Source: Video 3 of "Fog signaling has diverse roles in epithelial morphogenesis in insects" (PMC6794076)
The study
The authors examine the Fog signaling pathway, known from Drosophila as a regulator of epithelial cell shape, in early embryos of the beetle Tribolium castaneum. They knock down pathway genes by RNAi and compare live and fixed embryos with untreated ones.

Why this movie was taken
It is part of the description of normal development, before any knockdown. A wildtype embryo transiently expresses the membrane marker GAP43-YFP (green), from injected mRNA, so cell outlines are visible. The egg was mounted with its posterior pole towards the objective, filmed by confocal microscopy, and the movie was digitally rotated. Left panel: maximum intensity projection looking onto the posterior pole. Right panel: a transverse section along the dorsal/ventral midline; the outer surface of the egg faces left. Ventral is at the bottom. The printed clock runs from 0 to 165 min. A scale bar is drawn, but its length is not given.

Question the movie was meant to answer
What do the cells and the cell layer at the posterior pole do over this period, in surface view and in section?

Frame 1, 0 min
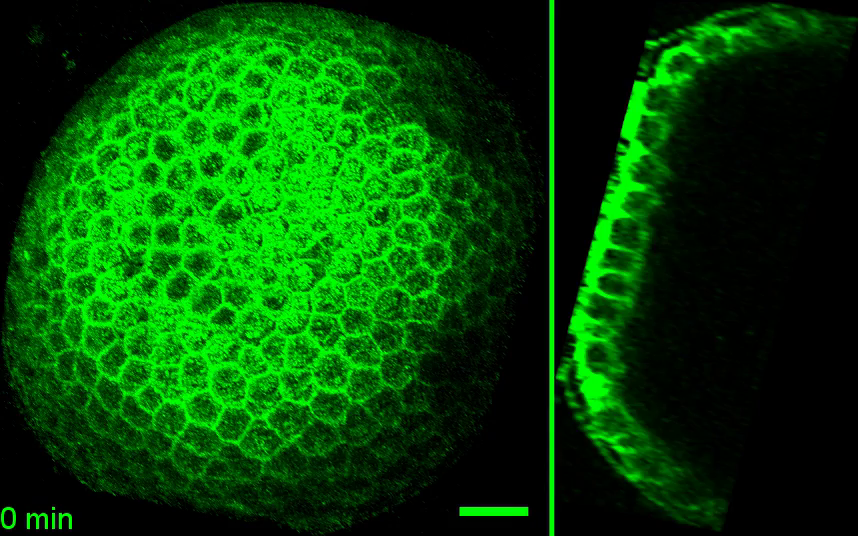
The posterior pole of this beetle egg is covered by the blastoderm, a single epithelial sheet wrapped around the yolk. GAP43-YFP marks its membranes, outlining closely packed, polygonal cells in surface view. In section, the same cells form one continuous row, with lateral membranes running inward from the egg surface toward an unlabelled, yolk-filled interior. The sheet's straight outer edge at the pole may reflect mounting or the edge of the imaged volume, so I would not read it as tissue flattening.

In Tribolium, the blastoderm gives rise to the embryo proper and the extraembryonic amnion and serosa, and the posterior tissue later folds inward. In Drosophila, secreted Fog acts through a G-protein-coupled receptor, the G-protein subunit Concertina and RhoGEF2 to activate Rho and myosin, constricting cell apices and helping the sheet bend. This wildtype movie provides the baseline of cell shape and tissue folding against which knockdowns can be judged.

At 0 min the sheet has not begun to fold: it shows no pit, and no cluster of cells has clearly narrowed apices. Cell outlines are broadly similar, and the layer's depth is fairly even across the pole. Whether the cells are already sealed from the yolk basally cannot be settled here, because the inner boundary is diffuse.

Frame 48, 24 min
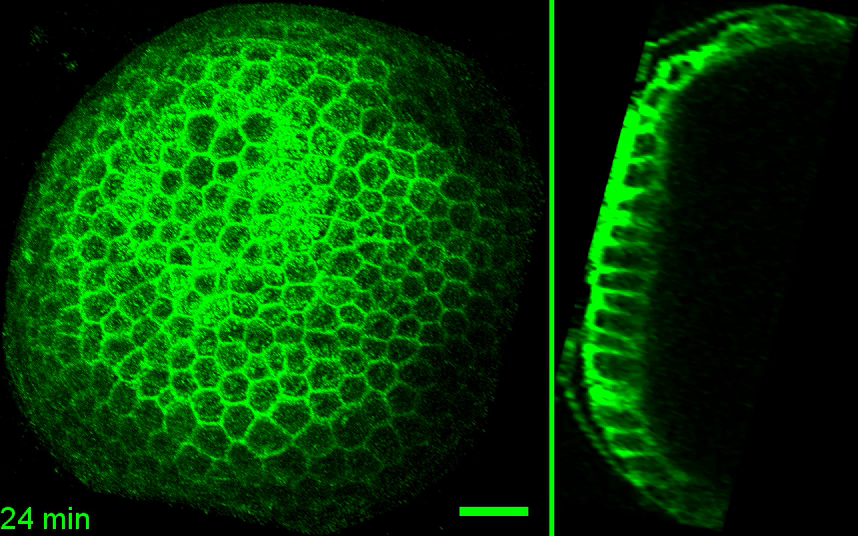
The posterior blastoderm is changing from a row of short cells into a more columnar epithelium, while its dorsal cells already creep ventrally. In surface view, dorsal cells travel about two-thirds of the scale bar over these 24 min, central cells about a third, and cells near the ventral margin barely move. The sheet is therefore converging towards ventral; the envelope stays still, so this is not drift of the egg. In section, lateral membranes become straighter and more closely spaced from the centre of the pole toward ventral, and many extend deeper toward the yolk. Smaller outlines become common in the central and ventral sheet, while several dorsal cells stay large.

In Tribolium, prospective embryonic cells condense ventrally by intercalation and by becoming columnar, while serosa cells flatten (PMC6047830). The serosa starts as an anterior cap (PMC7645651), so the large dorsal cells at this pole are probably not serosa, although fate is not marked here. Cortical tension, lateral membrane growth or convergence could drive the change, but myosin and Fog activity are not visible. Sharper lateral membranes could also partly reflect continuing cellularization. The cells have not formed a pit or fold, so convergence and columnar change precede visible bending.

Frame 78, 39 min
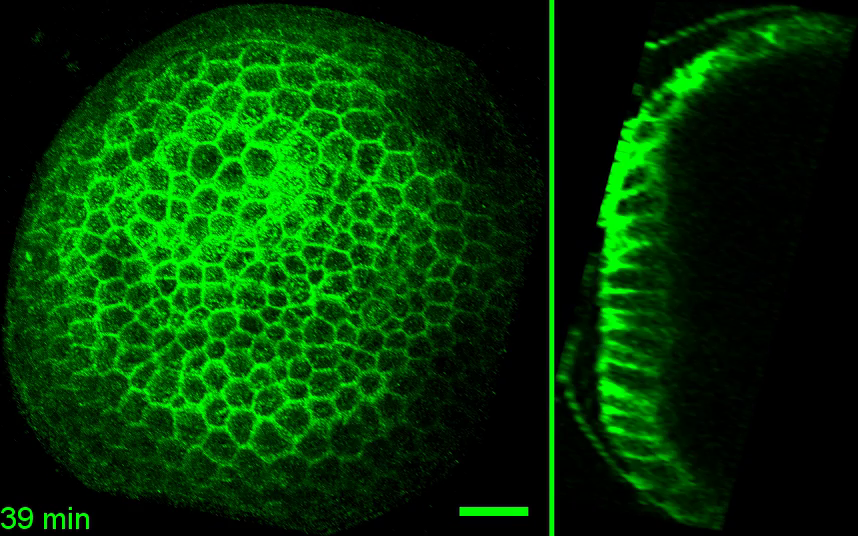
The posterior epithelium keeps becoming columnar, and its outer surface now begins to draw inward. In section, the central and ventral cells are taller and more tightly packed, with lateral membranes reaching deeper toward the yolk. Their apices recede slightly from a stationary outer line, probably the egg envelope. This gap opens ventrally and extends gradually toward the centre, so drift of the whole egg is unlikely to explain it. The movement probably starts a real flattening of the pole, although the imaging limit still truncates the outermost tissue.

Dorsal tissue continues to creep ventrally, by about half the scale bar over this interval, while the ventral margin hardly moves. Cells followed on the ventral side lose roughly a sixth of their apical area, whereas followed dorsal cells keep theirs. The regional contrast therefore grows because ventral apices shrink, not because dorsal cells spread. The speckled GAP43-YFP signal over the apices shrinks to a dorsal patch, perhaps as membrane leaves the envelope. Actomyosin tension could narrow individual apices, but passive crowding or rearrangement during convergence could too. The sheet has no pit or sharp fold yet.

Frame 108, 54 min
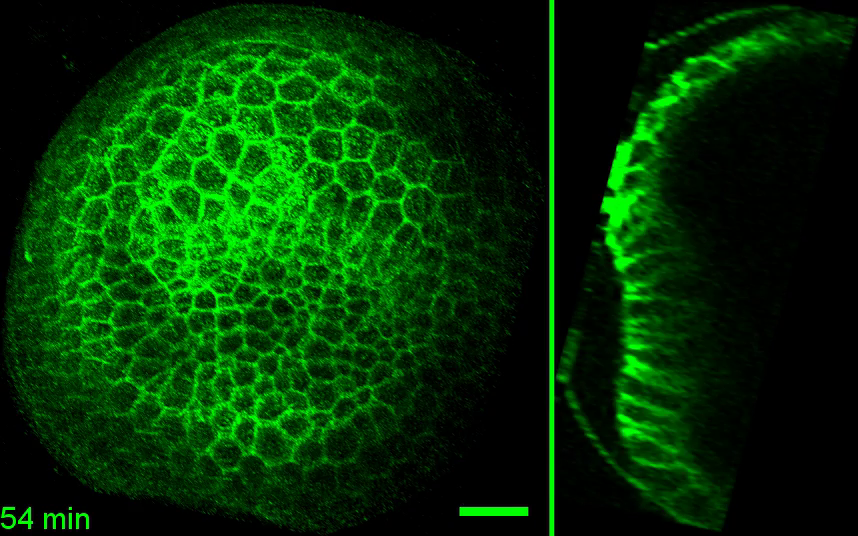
The posterior epithelium passes from flattening to shallow inward bending. In section, the central and ventral apices pull steadily farther from the stationary envelope, while dorsal cells stay close to it. A step therefore develops between the two regions, clearest from about 48 min. The receding cells also reach deeper toward the yolk and appear slightly taller, so they both lengthen and move inward as a sheet.

Dorsal cells flow ventrally by about 0.8 of the scale bar in these 15 min, faster than before, while the ventral margin moves about a tenth of a bar, so the sheet keeps converging on the bending region. Cells followed at the centre lose almost a third of their apical area and ventral cells nearly a fifth, but followed dorsal cells keep theirs. The sharper regional contrast therefore comes mainly from shrinking apices in the plate, and the boundary shifts ventrally because large dorsal cells travel there. Along one flank, outlines look stretched, partly because tilted lateral walls are projected into the surface view.

Apical actomyosin contraction probably helps draw the plate inward, but basal expansion or crowding by the arriving dorsal tissue could contribute. Small apices remain interspersed with larger ones, without an obvious coordinated ring or narrow furrow. The dent is broad and no deep pocket has formed.

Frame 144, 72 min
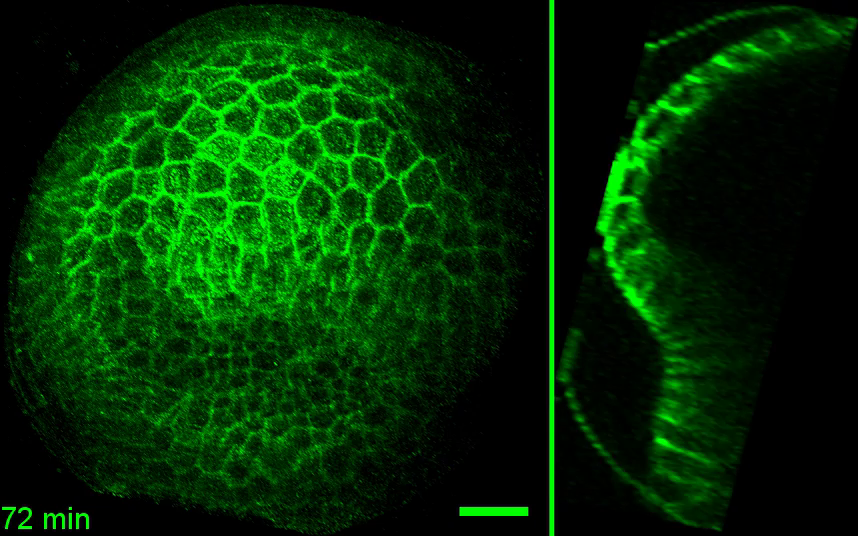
The posterior plate is now invaginating: the shallow dent has become a broad, concave depression with a rounded dorsal shoulder. In section, the central and ventral apices move steadily inward from the envelope, while the dorsal layer stays against it. Shoulder cells are tilted along the slope joining the two, so the epithelium bends as a continuous sheet instead of shedding cells. This shoulder is probably the start of the dorsal lip of the posterior amniotic fold, but it does not yet overhang a pocket.

The dorsal sheet flows ventrally as the plate sinks, speeding up from about a fifth to about 0.3 of the scale bar per 3 min. Dorsal cells travel some 1.4 bars, roughly three cell diameters, whereas the edge of the large-cell field advances less. Cells are therefore already moving onto the slope while others replace them dorsally. Outlines near the edge appear elongated towards the depression, through tilt, stretching or both. Small apices still pack the sunken plate; their dimmer GAP43-YFP largely reflects depth, which also hides their full height.

Inward pull by plate cells and active movement or pushing of dorsal tissue could act together; neither force is measured here.

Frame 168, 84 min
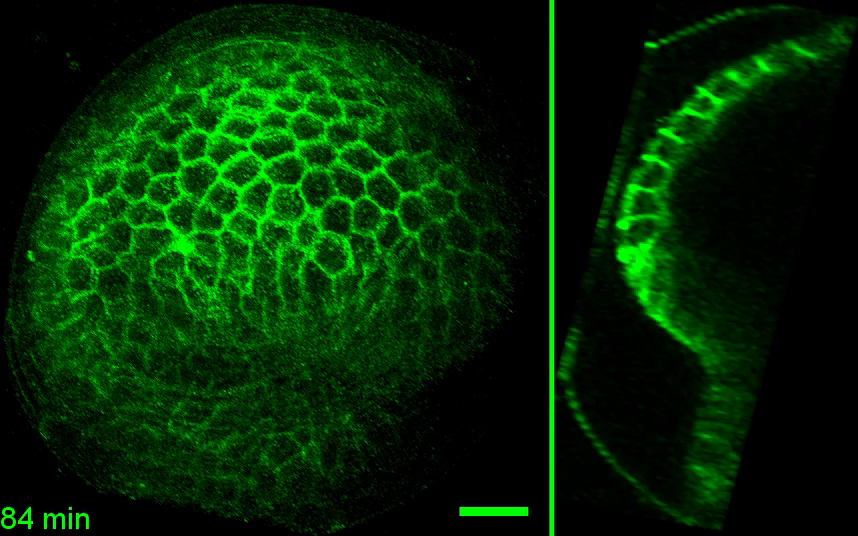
The posterior plate invaginates further, and the dorsal tissue now lets go of the envelope. In section, the plate's apical surface moves well inward, while the shoulder recedes less, deepening the depression and sharpening the bend. Between about 75 and 81 min, the dorsal cells' bright contact with the envelope disappears and a narrow gap opens. The speckled GAP43-YFP patch over their apices fades too, fitting its earlier interpretation as membrane near the envelope. Pull transmitted from the plate could have detached these cells; volume loss could add to the gap, but the envelope itself does not shift.

The dorsal sheet flows steadily toward the depression, at about 0.3 of the scale bar per 3 min, with more cells appearing behind. Speed is nearly even across the visible dorsal sheet, and followed cells keep the same apical area, so it travels with little stretching. Outlines at the rim remain elongated toward the plate. The shoulder still does not clearly overhang a pocket, and plate cell height is cut off by imaging depth.

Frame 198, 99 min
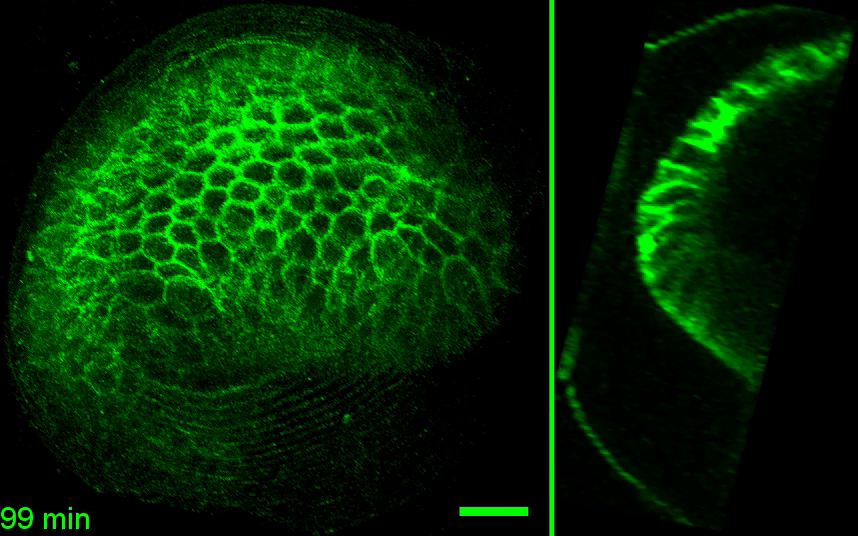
The invagination deepens as the dorsal epithelium flows over its lip. In surface view, the bright membrane junction near the rim moves ventrally and is lost in the depression by about 93 min. In section, a bright cluster of shoulder membranes likewise moves onto the inward slope, so cells are rolling around the bend. The flow slows by about half around 90–96 min, then resumes at roughly 0.3 of the scale bar per 3 min. The slope lengthens, and by 99 min the plate's floor has sunk beyond the imaged volume. The ventral fine arcs are mostly envelope, not plate cells.

The dorsal sheet at the shoulder is now thicker, with lateral membranes longer, closer together and curving inward. Followed dorsal cells lose about a fifth of their apical area as they approach the lip, so individual cells really narrow, and probably lengthen, instead of simply being replaced by narrower ones. The earlier contrast between broad dorsal and columnar ventral cells was therefore not a fixed identity boundary here.

Pull from the sinking plate could drive the flow, but active dorsal shortening or rearrangement could push too. The widening envelope gap fits inward pull. The dorsal lip still does not overhang in this section.

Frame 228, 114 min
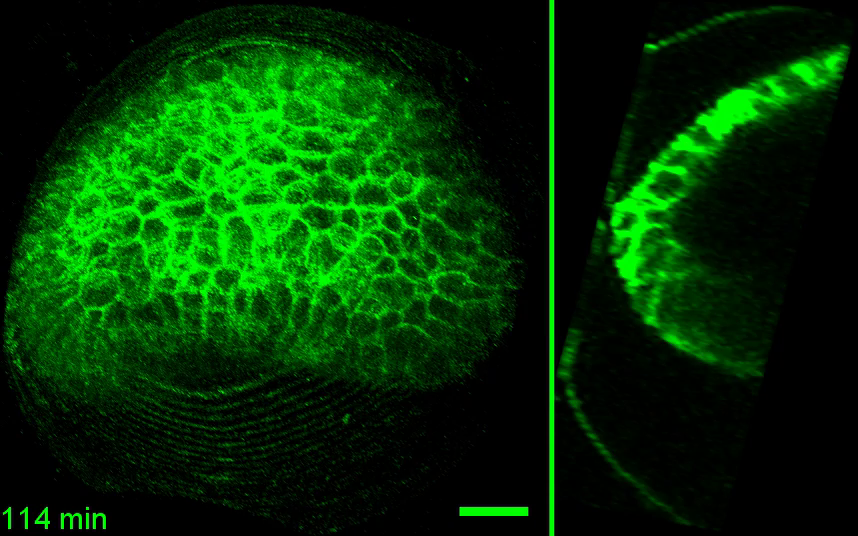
The dorsal epithelium keeps flowing over the rim, and its lip now swells posteriorly toward the envelope. In surface view, cells move ventrally at about 0.3 of the scale bar per 3 min, rising to 0.4 by 114 min, until the rim is lined by narrow outlines pointing into the depression. The last large, pale cells on one flank drop from sight. In section, the shoulder shifts outward slowly at first, then clearly between 111 and 114 min, almost closing its gap with the envelope while the more dorsal sheet sinks away and straightens. The bend is thus being reshaped, not simply pulled inward, so the earlier fit between a widening gap and inward pull no longer holds at the lip.

Displaced yolk, dorsal tissue pushing behind or embryo rotation could force the lip outward; none is measured. Followed dorsal cells keep their apical area, so the narrowing seen as cells neared the lip has stopped here. Central outlines become bright, jumbled and partly stretched crosswise, suggesting crowding or rearrangement, though projecting tilted membranes would look similar. The lip still does not overhang the plate.

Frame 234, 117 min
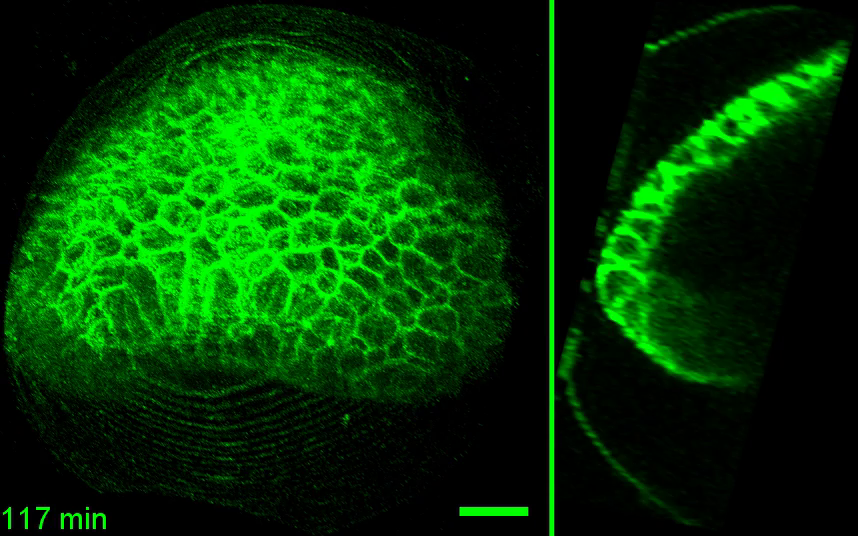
The dorsal epithelium surges ventrally as a coherent sheet, carrying the lip of the fold farther across the sunken plate. In surface view, many outlines shift by roughly a cell diameter or more within one 3 min step while the envelope stays still, so the embryo's tissue is moving inside its shell. In section, the lip's most posterior point moves mainly ventrally and slightly outward, and the dorsal layer behind it becomes a smoother single row of distinct cells.

Cells at the rim look strongly elongated along the direction of flow, consistent with stretching as they round the bend, though their tilt exaggerates it. Much of the central jumble resolves into polygons, so tilt or transient crowding explains it better than lasting disorder.

Pull from the invaginating plate, pushing from dorsal tissue and rotation of the embryo with its yolk remain possible. The inner slope now runs almost straight inward beneath the lip, approaching a true overhang without yet clearly enclosing a pocket.

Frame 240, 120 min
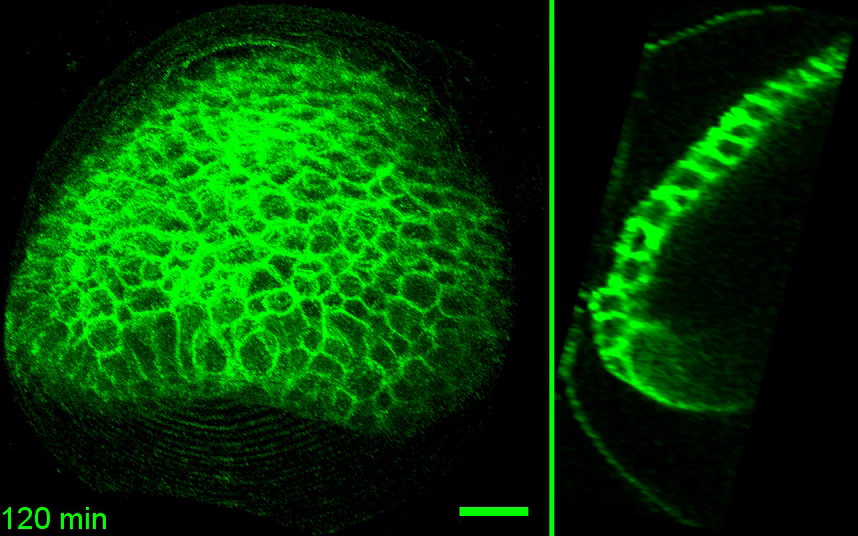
The dorsal epithelium keeps accelerating ventrally, now carrying its rim along. In surface view, the sheet advances by about 0.9 of the scale bar, or two cell diameters, and its edge moves nearly as far. The elongated rim cells appear to travel with the edge instead of disappearing over it, so the fold is probably advancing bodily, with less rolling around a fixed bend than earlier.

In section, the lip moves ventrally until it nearly or actually meets the envelope, and the inner slope shifts the same way. The dorsal layer behind it recedes slightly and straightens, remaining a single row of distinct cells. The lip is therefore a local bulge, and contact could brace or resist it.

Several rim cells look rounder and larger, perhaps because they face the objective more directly. Central outlines look crowded, and those on one flank stretched crosswise. However, cells nearer the rim move at least as far as those behind them, so the sheet is not visibly compressing along the flow; tilt or an already compressed shape fits better. The joint shift of lip and slope keeps embryo rotation plausible alongside pulling or pushing. The slope still does not visibly enclose a pocket.

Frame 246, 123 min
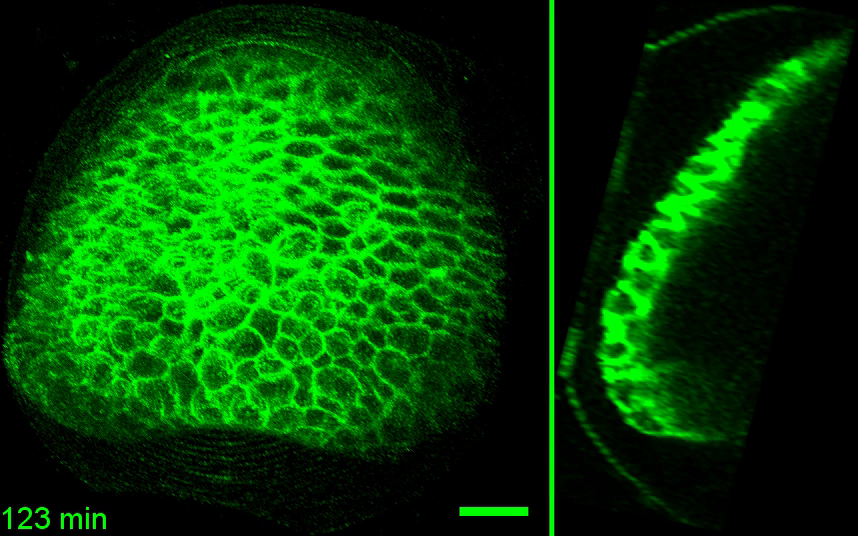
The dorsal epithelium keeps sweeping ventrally, but its lip now pulls back from the envelope instead of pressing against it. In section, a clear gap reopens while the lip and inner slope both move farther ventrally, and the bend becomes broader and rounder. The contact suggested at 120 min was therefore brief and did not hold the fold in place.

In surface view, the rim advances again, and many of the long, narrow outlines along it give way to rounder polygons. Much of their elongation was probably tilt or temporary stretch. Farther back, especially on one flank, cells form rows of ovals lying across the flow, and in section the dorsal layer's lateral membranes become closer and zigzagged. The sheet nevertheless moves at an even pace, about 0.9 of the scale bar per 3 min once its slope is allowed for, so these cells are not being squeezed now. They may have arrived already shortened along the flow, or slanted membranes and a tilted sheet may make them look so.

Even movement of the whole visible sheet gives no sign of crowding behind the rim and leaves whole-embryo rotation possible, alongside pulling or pushing. The thin inner slope continues inward without visibly enclosing a pocket.

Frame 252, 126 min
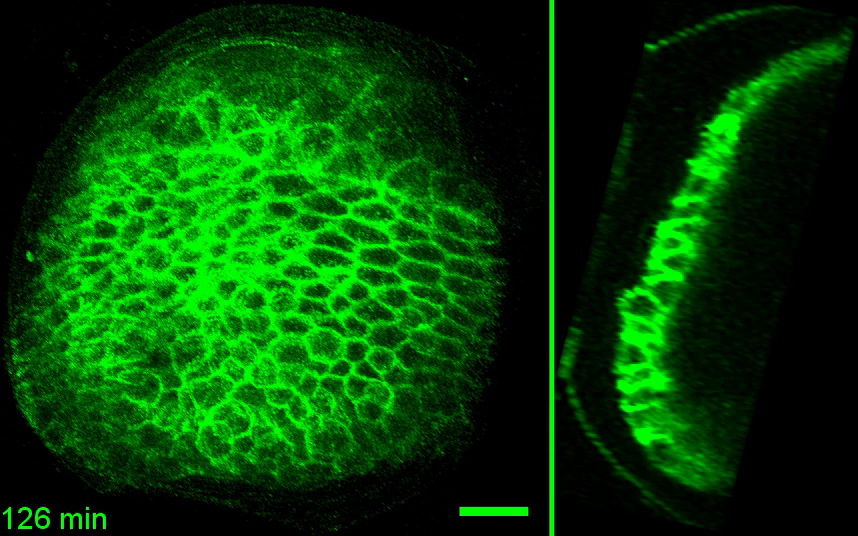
The dorsal epithelium sweeps ventrally by about one scale bar, more than two cell diameters, and its advancing rim now rounds over toward the ventral side. In section, the thin, nearly straight inward slope is replaced by a broader, curved layer extending farther ventrally and narrowing the space beside the ventral envelope. The lip itself recedes slightly from the posterior envelope. The fold is therefore advancing across the sunken plate bodily, though embryo rotation would carry lip and slope together in the same way. The plate remains hidden, and no enclosed pocket can be seen.

The crosswise ovals on one flank travel with the sheet and keep most of their elongation, about twice as long across the flow as along it. Their outlines become clearer as they face the objective more directly, so tilt may have exaggerated their narrowness, but a real crosswise shape persists. Farther dorsally, a thinner, dimmer layer now meets the taller cells at an abrupt step in section, where larger, fainter outlines appear in surface view. This could be prospective serosa drawn in behind the fold, since in other Tribolium embryos the serosa spreads from an anterior cap over the posterior pole (PMC7645651). Fate is unmarked and depth also dims it.

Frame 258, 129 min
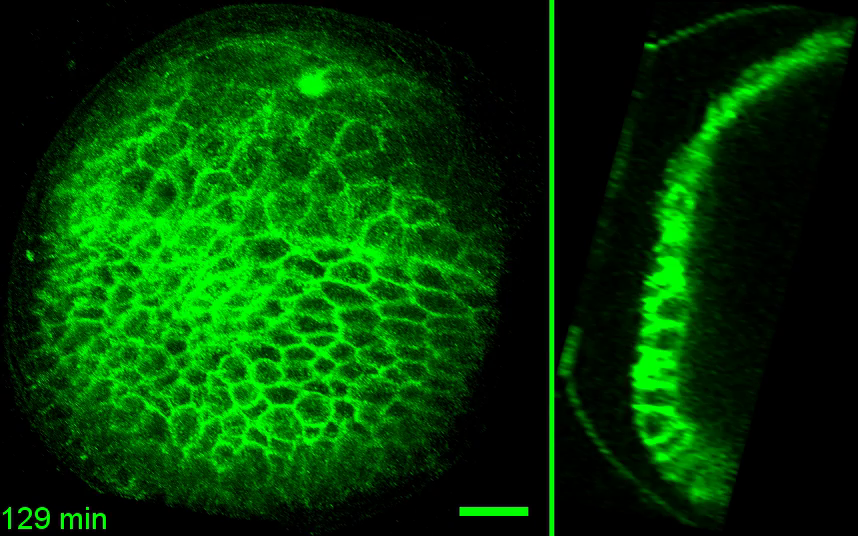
The dorsal epithelium sweeps ventrally again, and a field of larger cells follows it onto the posterior pole. In surface view, the border between these cells and the smaller, packed ones shifts ventrally by more than a cell diameter. In section, the thin dorsal layer likewise extends farther towards the pole, although its abrupt step now looks like a graded transition. Clear, broad outlines show that depth alone did not create the contrast at 126 min. This strengthens the case for prospective serosa drawn in behind prospective amnion or embryonic tissue, but fate remains unmarked.

Cells near the ventral rim become smaller in outline and disappear from view while the rim itself advances little, so they probably roll around the curve. The fold's curved end reaches closer to the ventral envelope as the layer recedes from the posterior envelope and its local bulge smooths out. Pull from ahead would fit, but whole-embryo rotation could also produce this. One flank stays crowded, and no enclosed pocket is visible. A compact bright body appears dorsally; its identity is unclear.

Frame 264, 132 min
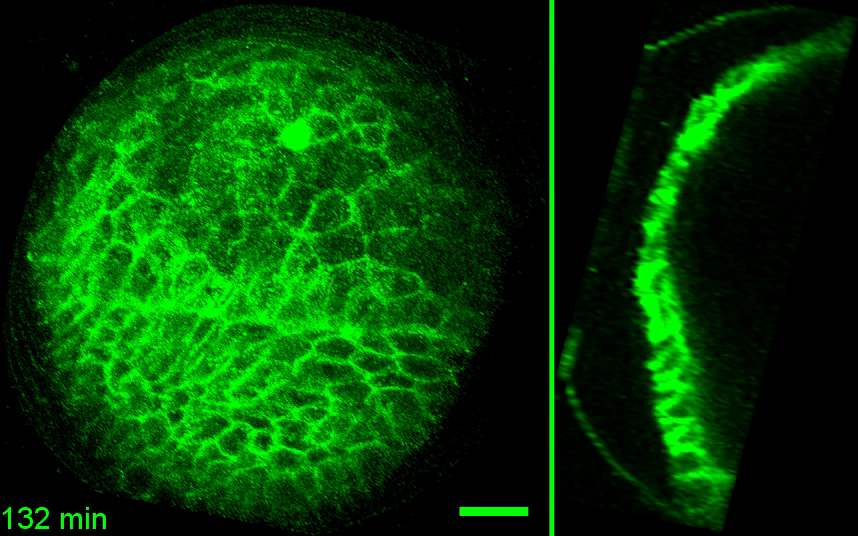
The dorsal epithelium makes another fast ventral sweep, and the large-cell field now covers most of the dorsal half of the pole. In surface view, its border with the smaller cells moves by roughly the scale bar's length. The compact bright body travels the same way with its neighbours, so it is probably attached to or inside the tissue.

In section, the sheet's most posterior point now lies near this border, where the thin layer meets the thicker one at a bright kink. The thin layer bulges slightly outward, while the thicker layer tilts inward and its rounded ventral end is lost. The advance towards the ventral envelope at 129 min therefore did not continue here.

The border appears as a bright, nearly continuous line. A contractile cable rims the closing serosa in Tribolium, but stacked membranes at the kink could look similar, and myosin is unlabelled. Long, slanted outlines beyond it probably combine stretch with tilted lateral walls. Pull on the thicker layer would fit, as would rotation combined with bending.

